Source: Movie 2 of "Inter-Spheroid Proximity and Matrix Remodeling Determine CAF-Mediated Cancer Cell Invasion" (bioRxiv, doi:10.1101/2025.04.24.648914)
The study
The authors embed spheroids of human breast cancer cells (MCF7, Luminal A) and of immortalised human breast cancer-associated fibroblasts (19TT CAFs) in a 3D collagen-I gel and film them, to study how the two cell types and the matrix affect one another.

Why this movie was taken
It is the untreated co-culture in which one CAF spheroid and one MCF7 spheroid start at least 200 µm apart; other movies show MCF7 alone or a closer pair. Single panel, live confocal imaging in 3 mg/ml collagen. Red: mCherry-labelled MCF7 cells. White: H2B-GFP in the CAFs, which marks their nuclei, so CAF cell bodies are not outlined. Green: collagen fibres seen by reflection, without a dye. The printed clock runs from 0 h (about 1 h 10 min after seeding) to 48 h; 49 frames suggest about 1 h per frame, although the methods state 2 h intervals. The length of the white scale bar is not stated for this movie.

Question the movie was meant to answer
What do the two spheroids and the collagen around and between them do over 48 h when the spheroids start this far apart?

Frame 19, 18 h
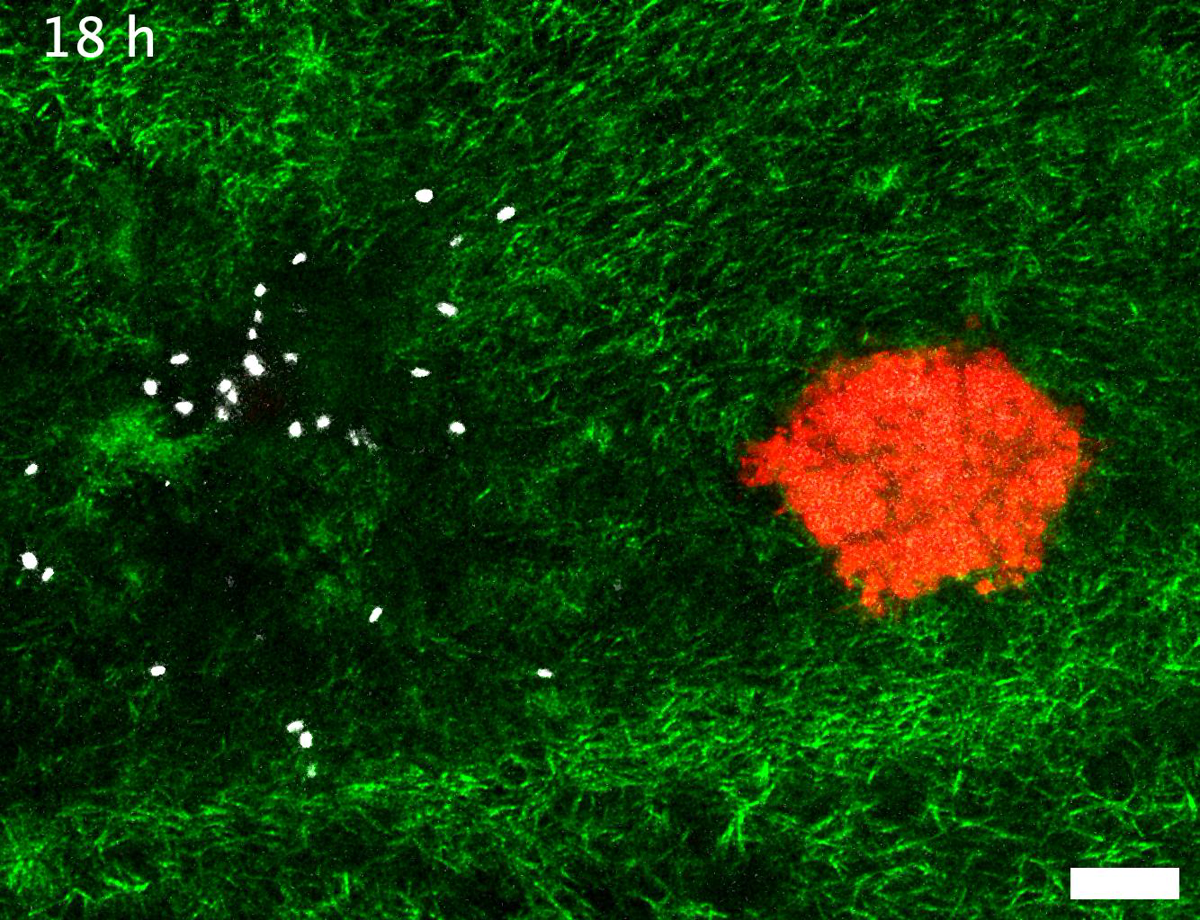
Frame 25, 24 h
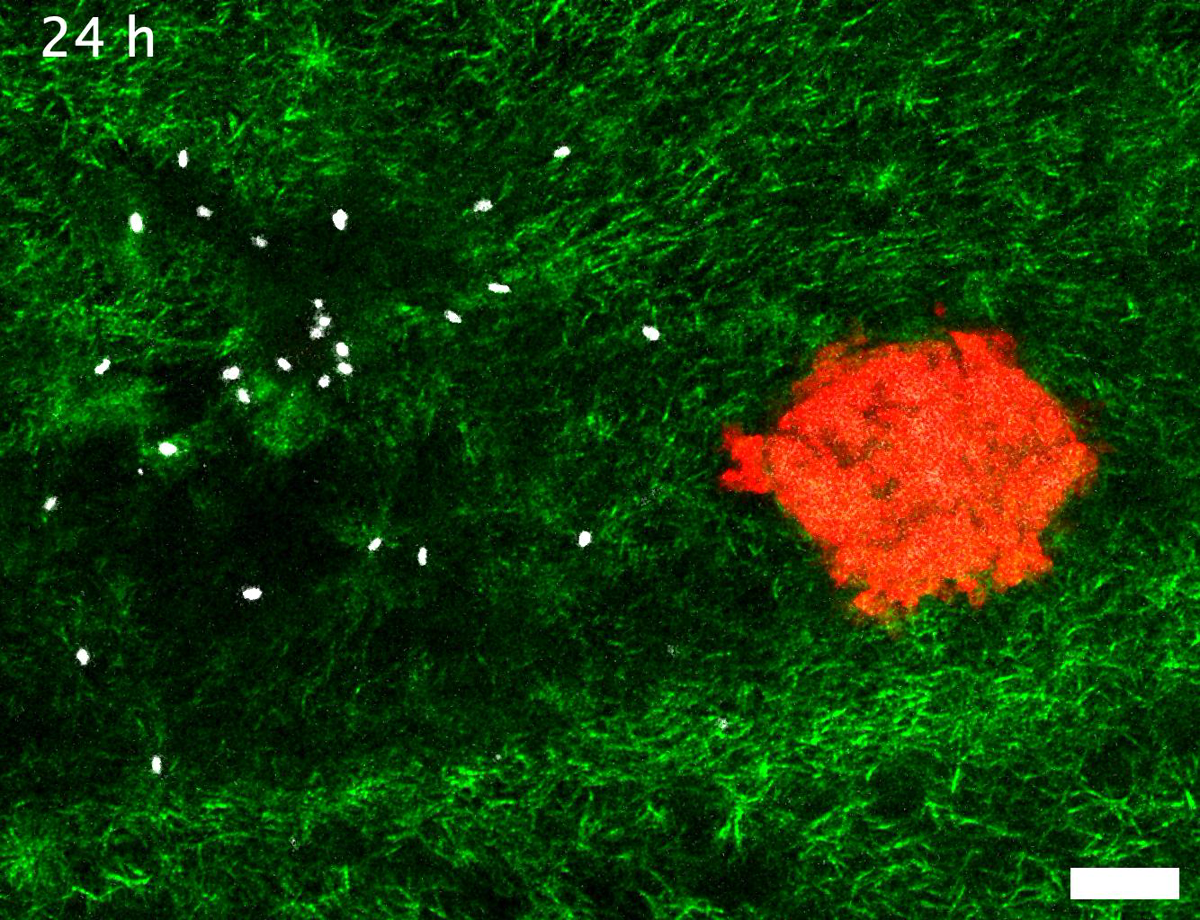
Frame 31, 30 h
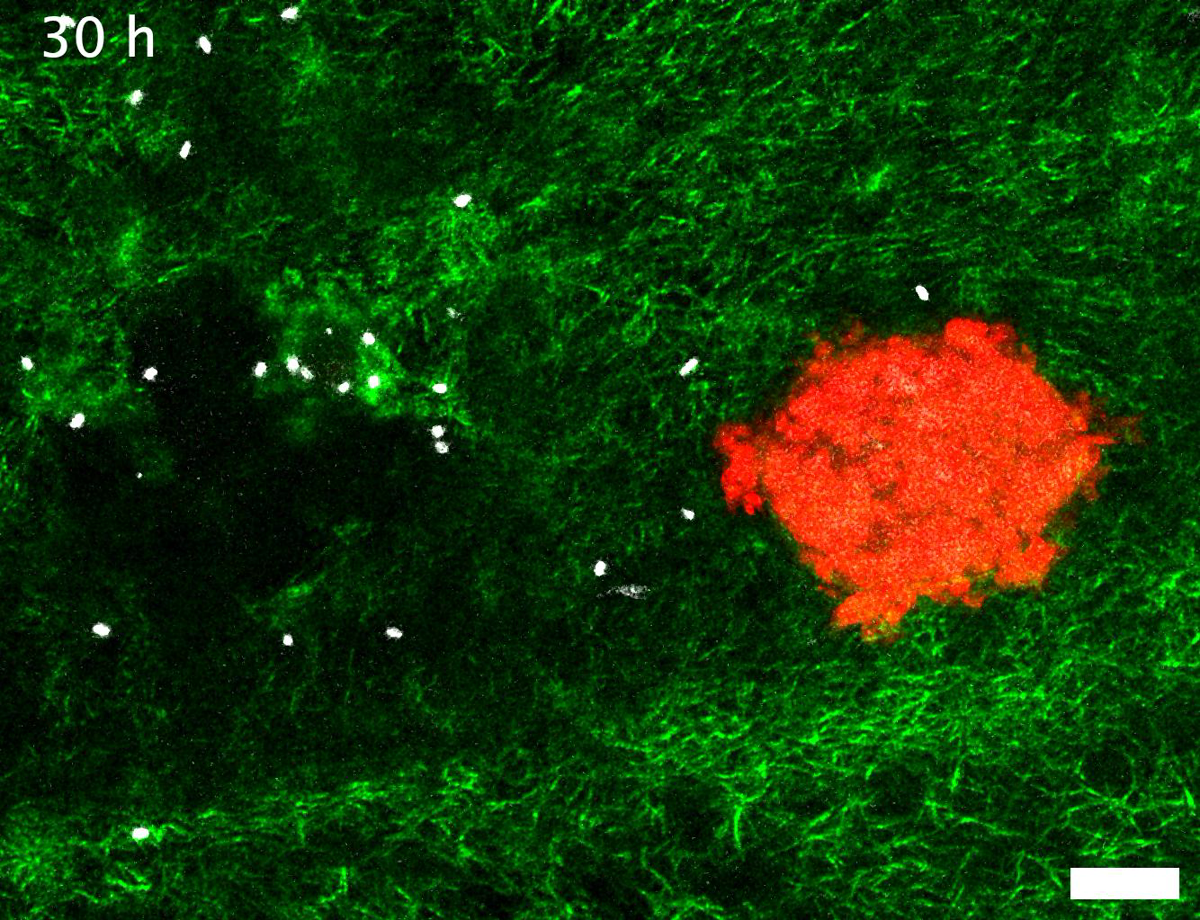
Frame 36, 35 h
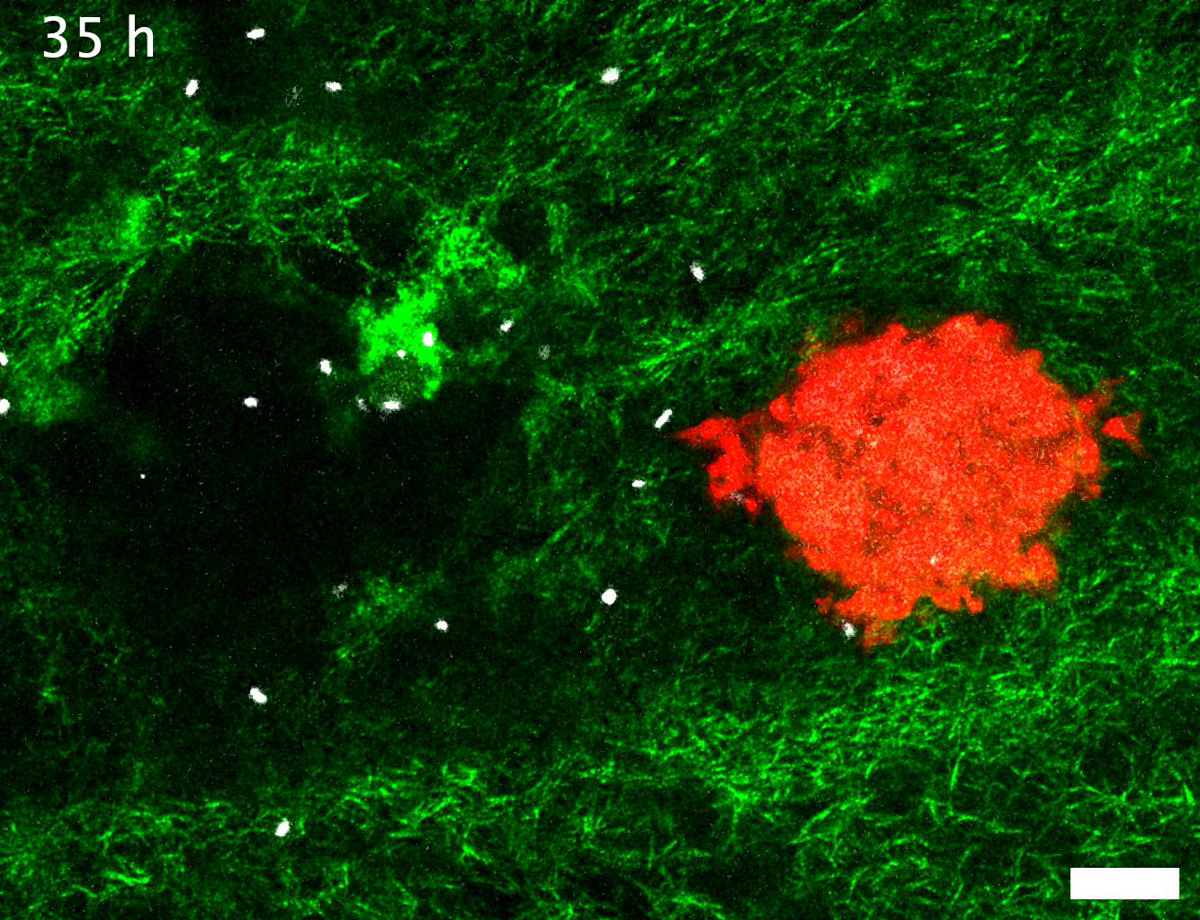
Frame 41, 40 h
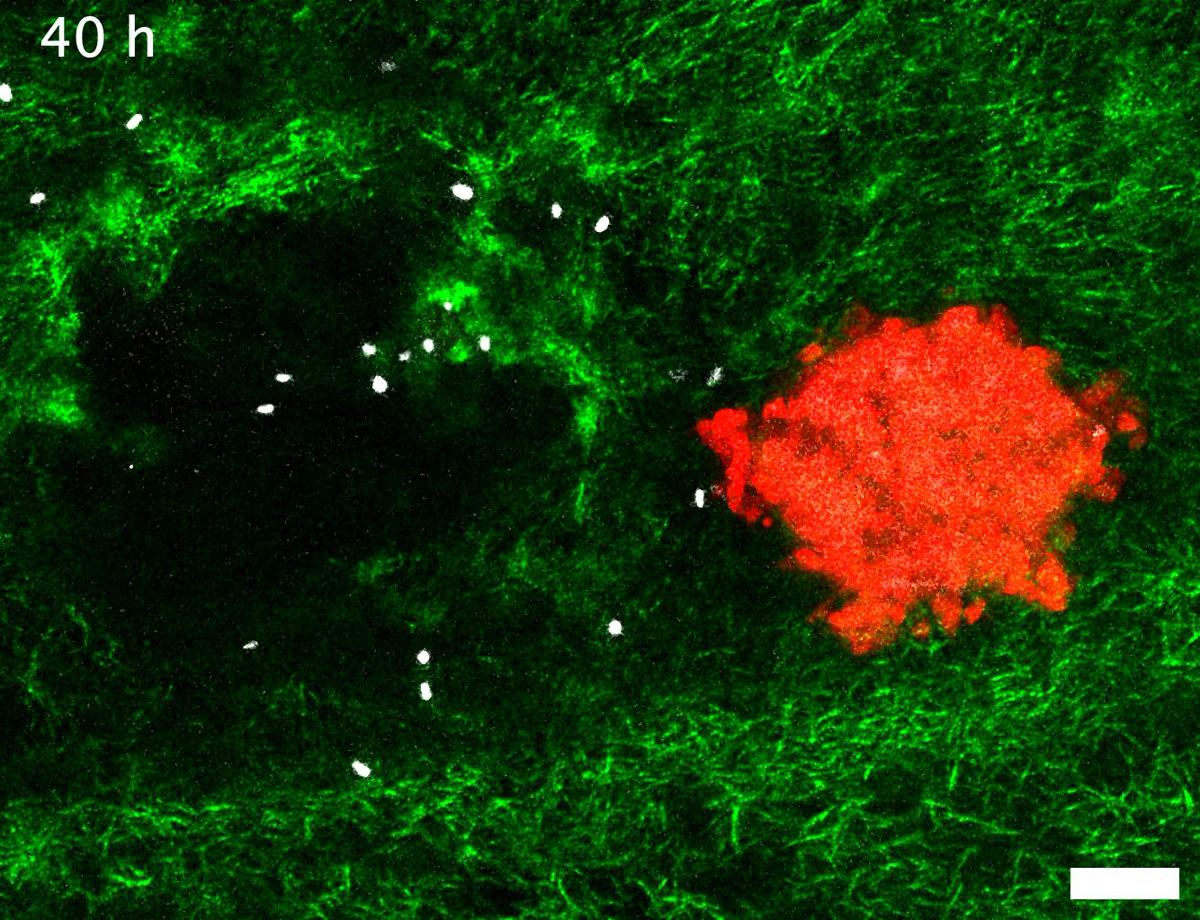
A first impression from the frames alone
The void opens abruptly, as if weakened gel had failed, and it is centred on the site the CAFs had left rather than on the moving core. Seen: a poorly reflective patch just below the original CAF seat widens slowly from 18 h, then becomes a large, sharply bounded void between 28 and 32 h while reflective collagen appears around the displaced core. The core ends in the upper, tumour-facing part of the void. Known: fibroblasts contract collagen and cut it with proteases. Inference: early local digestion weakened the gel, which then tore and recoiled with the core. A mechanical threshold would explain the sudden change better than steady digestion. Steeply oriented or out-of-plane fibres could also look empty.

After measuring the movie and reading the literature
Collagen beside fibroblasts appears to tear and recoil
In one film, a dark hole that had grown slowly for about ten hours in the collagen near tumour fibroblasts more than doubled in two hours while the gel on its two sides moved apart, which looks like a tear under tension, although its cause was not tested.

What is seen is one event in one sample, with a partial repeat in 1 of 5 other movies. Whether the collagen ruptured or left the focal plane, whether proteases weakened it and whether traction broke it are untested; the files hold no z-stack, collagen dye, cleavage probe or inhibitor added at the step.

From about 18 h a dim patch grows slowly below and to the right of where the CAF spheroid began, at roughly 1.5 thousand pixels per hour. Between 29 and 31 h on the clock (frames 30-32) dark area rises from 22.5 to 54.2 thousand pixels; later growth averages 5.5 thousand per hour, so the step is a minority of the final void. Distant gel stays still and sharp.

Gel left of the void moves toward the core by 10 px in the hour before, then reverses by 20 and 27 px while gel at the core moves the other way by 22 and 10. These are the two largest separations among 26 intervals. Collagen joining the sides is visible in frame 30 and gone in 31. Reflected signal in a fixed box is nearly flat across the step, although a larger smoothed window leaves about a fifth of the loss unmatched. I read this as tearing and recoil within a longer period of collagen loss, at about 70%.

Some measurements do not fit neatly. Left gel moved away twice earlier without a void jump, with the core side moving the same way; area also grew at times without recoil. In Movie 3 the inward creep, reversal and largest step recur at 17->20, but a second large step has no left reversal, and signal falls. Movie 6 (BB-94) has no large void but lasts only 24 h. Movie 8 cannot serve as an inhibitor test, because its caption and Fig. 5A disagree.

The void is nearer the old seat than the core, but its centre lies 50-60 px below the seat, which stayed reflective until frame 29. So the slow patch began beside the seat and the step took it in.

The paper calls the void progressive degradation, shows this sample at 24 and 48 h and averages void fraction into a smooth curve. The nearest paper opened, PMC5640679, shows CAF force widening micrometre gaps in basement membrane. What remains new is the large, rapid separation in collagen I, in a limited search. The decisive test is dye-labelled collagen in z-stacks at minutes, with myosin or MMP inhibition just before the step.

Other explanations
1. Steady MMP digestion alone (about 12%): explains slow phases and long-term signal loss; does not explain the two sides separating with nearly flat total signal.
2. Contraction compacting gel onto the core without rupture (about 10%): explains the bright clump, but would pull left gel inward, whereas it moves outward at 30->32.
3. Collagen moved out of plane or tilted (about 7% as sole cause, and may contribute): the paper's Fig. S3 legend says CAFs move fibres between planes. The darkness lasting to 48 h favours a real hole but does not exclude this.
4. Focus or stage step (<2%): far field unmoved and equally sharp.
5. Footprint of the departed spheroid: against in Movie 2, where the seat was reflective from frame 17 to 29 and the core had left by frame 23; plausible in Movie 8.

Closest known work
Nearest, PMC5640679 (opened by passages): colon CAFs pull and widen gaps in basement membrane; widening of laser-made holes is blocked by blebbistatin, not GM6001. Same: CAF force opens holes in matrix. Left as new: a void more than doubling in 2 h in collagen I, with the two sides moving apart; here the role of force is not tested, as it was there.
PMC9936192 (opened by passages): time-lapse of collagen remodelling by breast CAF spheroids, analysed as pores and aggregates; the passages read do not report rupture.
PMC11069407 and PMC7229653 (abstract openings only): spheroids contract collagen, or are embedded in it; no tearing in what was shown.
From memory only: necking and failure of constrained microtissues under cell tension; the title search did not return it.

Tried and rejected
Radial PIV averaged around the void did not single out 30->31; the side-specific windows that did were chosen after seeing the event. My first reading of 24->25 and 28->29 as smaller tears is withdrawn: both sides moved the same way and area hardly changed. The nuclear-density core tracker jumped to migrating cells; the dim core signal was used instead. Movie 8 was dropped as a BB-94 test. In Movie 3 the left-box signal falls across the step (31.3 at frame 17 to 25.9 million at 20), so signal conservation does not repeat; the expanding tumour mask and saturation confound it. Far windows there also drift -4 to -6 px over most of frames 10->15, and 9 of 12 left windows matched at 18->19. Movie 6 thresholding picks up gel already dark at 0 h, so it was judged by eye with its non-rising area.

